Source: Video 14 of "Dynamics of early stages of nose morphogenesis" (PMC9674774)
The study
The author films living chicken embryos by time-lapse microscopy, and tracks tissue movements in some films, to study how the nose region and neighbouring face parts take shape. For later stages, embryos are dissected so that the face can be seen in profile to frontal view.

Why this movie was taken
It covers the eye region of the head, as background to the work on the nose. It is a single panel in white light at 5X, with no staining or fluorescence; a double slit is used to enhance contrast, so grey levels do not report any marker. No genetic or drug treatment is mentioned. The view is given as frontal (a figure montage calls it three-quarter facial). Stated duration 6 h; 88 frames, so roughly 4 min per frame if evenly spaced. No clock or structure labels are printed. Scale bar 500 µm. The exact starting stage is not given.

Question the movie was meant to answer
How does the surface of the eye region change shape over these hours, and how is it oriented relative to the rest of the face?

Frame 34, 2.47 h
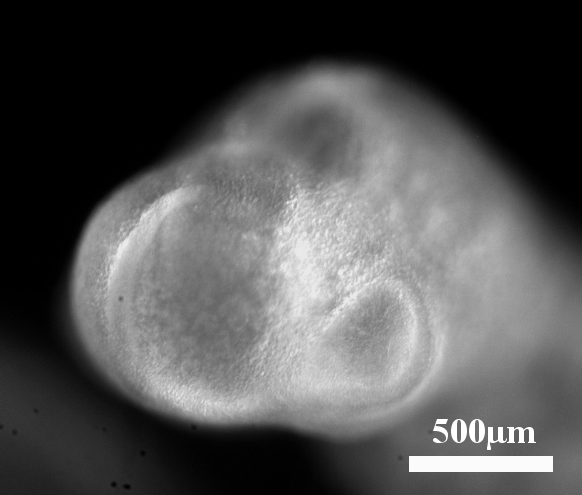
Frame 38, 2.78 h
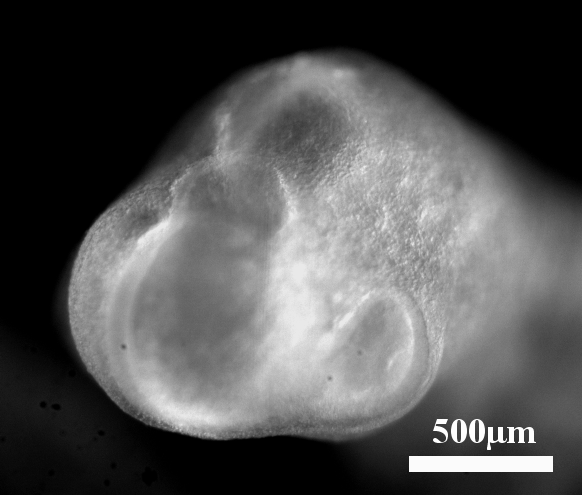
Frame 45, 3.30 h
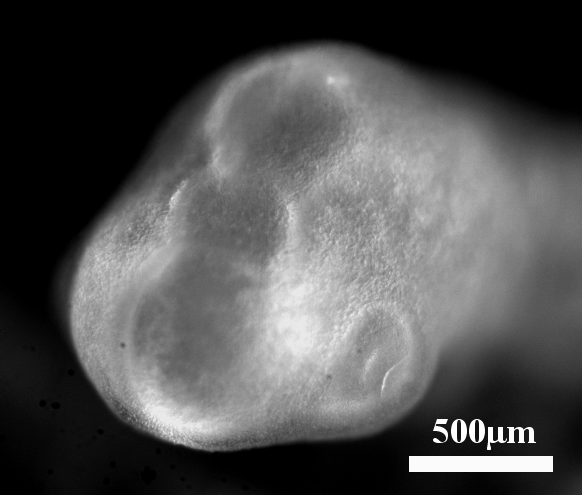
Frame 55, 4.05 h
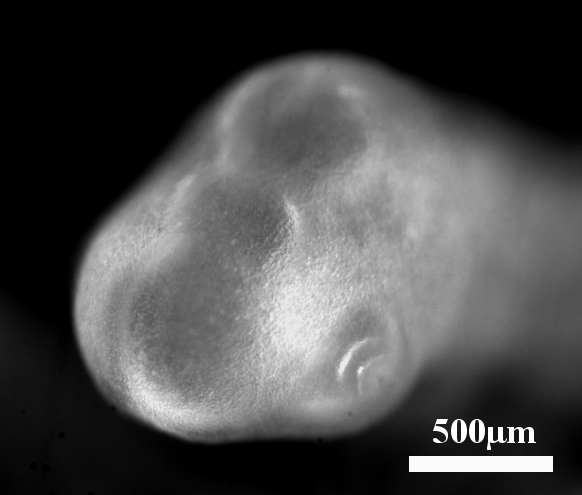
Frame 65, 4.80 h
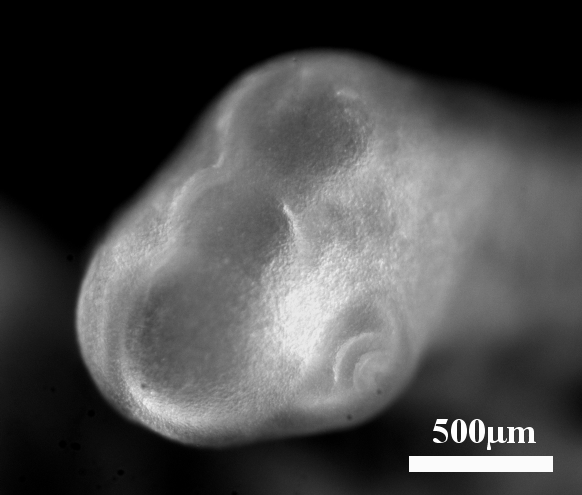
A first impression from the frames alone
The film appears stabilised, and its drifting specks reveal a hidden steady travel of the head away from the neck. Seen: a close pair of specks beside the head and a single speck over the forebrain shift by the same amount between frames (2.70-2.85 h and 3.22-3.38 h), then jump back; late in the film a thin background line shifts nearly with another speck (5.47-6.00 h). The crown is cut by a straight black edge at 0.38-0.45 h, as if the frame had been shifted. Inference: specks and line are probably fixed in the optics or camera and the images were moved to follow the head. Their motion then reports the reverse of head travel: by rough estimate from the contact sheets, about 100 µm in 9 min at 2.7-2.85 h and about 200 µm in half an hour at 5.5-6.0 h, directed away from the neck, with jumps where the embryo was probably re-centred. It would also explain the bright background advancing on the forebrain late on. The cause could be axis extension pushing the head, membrane tension, settling or stage drift. My notes treated the specks only as independent debris.

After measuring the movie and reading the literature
Drifting specks show the head film was stabilised
The dark specks sliding over this chick-head film keep a fixed pattern tied to the camera image, so the film was shifted to hold the head still; undoing this shows the head moved past the camera in stretches, but not whether embryo growth or mere drift moved it.

What could not be tested comes first: no raw frames, stage log or dish fiducial exist here, so what moved the head stays open, and the key test did not repeat in the one other film tried.

The chick head in Video 14 looks nearly stationary while dark specks slide over it. The specks form one rigid pattern. A map built from the other stretches of the film finds the same offset in 66 of 66 frames (16-81), beating mirrored and rotated controls in 65, with almost no rotation or scaling. A second test uses the straight black edge that sometimes cuts the picture. Chosen without reference to the specks, it is found in 16 frames; in all 14 that can be placed, its distance to the speck pattern stays within about one pixel, though its row varies by 38. Two frames could not be placed, and after frame 33 this edge is invisible. The head itself moves only some 23 pixels in sum. So the frames were translated to follow the head. The thin line agrees in 7 of 7 early frames but only 5 of 8 late ones.

Undoing the translation gives six stretches of head movement relative to the camera, separated by five jumps of about 240-370 um. The first reader's two estimates hold, but travel is not steady: 4.8 to 16.4 um/min, leftward to downward. Micrometres depend on the movie's bar; Fig. 6b's bar disagrees by about 1.6-1.7 times.

The jumps look like re-centring: the neck edge does not follow them at 5 of 5, left background clearly at 3 of 5, with one partial and one uninformative. Between jumps the evidence conflicts. Left background travels with the head in two early stretches, as stage drift would give, but lags in the other four, as sliding would give. The neck edge goes with the head in 47-62 and 72-81, against the head being pushed off its neck, yet lags in others. These are blurred edges. The rinsed embryo, head propped on a plastic thread, could settle or slide; active flexure, described by this author, is not excluded.

I found no note of stabilisation for Video 14; the supplement declares registration for Video 20, and a later paper by the author names StackReg. Of five other movies, two have moving black margins; in MOESM18 specks turn with the margins but change distance from them.

The result is a caution: in this film speck motion is a processing effect, positions are not laboratory positions, and frames 82-88 repeat frame 81.

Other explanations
1) Independent floating debris: excluded for the constellation (66 of 66 frames). A few further specks may be real debris; not counted. 2) Specks on the dish: would not keep the edge distance (14 of 14) nor jump against the head; under 3% here, but a cause of this sort is open in MOESM18, where edge distance is not constant. 3) Stage or microscope drift alone: fits 16-34 and 42-46; the later background shift speaks against it as sole cause; about 35% as main cause. 4) Settling, tipping or sliding of the rinsed embryo with its head over a plastic thread: fits the late background shift and the refocus and pose change at 33-37; about 40%. 5) Active flexure or axis extension: the author reports forward rocking (Video 27), and the pose changes. Against: the neck edge moves with the head in 47-62 and 72-81 and direction varies. For: it lags in 35-41 (0.7) and 42-46 and 63-71 (0.4-0.5). About 25%. Background values are threshold crossings of blurred, brightening tissue, with within-stretch correlations from about 0.1 to 0.95, so the split among 3-5 is judgement.

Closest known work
PMC9674774 (opened): same movies; declares registration for Video 20, no head path for Video 14. PMC10973335 (opened, passages), nearest: same author names StackReg for removing head rotation and describes the head rocking forward in normal development; differs in being electrical stimulation and in showing the rotation on purpose. PMC11355451 (opened, passages): image stabilisation for stage drift; cell cultures, not embryos. Left as new: only that this one file was stabilised without my finding a note of it, and its translation record.

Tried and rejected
Frames 1, 5, 7-14 could not be placed (no better than controls), so the path starts at frame 16. Consecutive-frame voting failed at 46-47 and was replaced by global matching. My first edge count chose frames after seeing the offsets; replaced by a blind criterion, 14 of 14 placeable of 16 found. Line finder often failed. Spot voting across other movies printed nothing. MOESM18 speck-to-edge distance is not constant, so it does not repeat the key test; its speck tracking fails after frame 8. Raw frames, stage log and dish fiducial: not available.

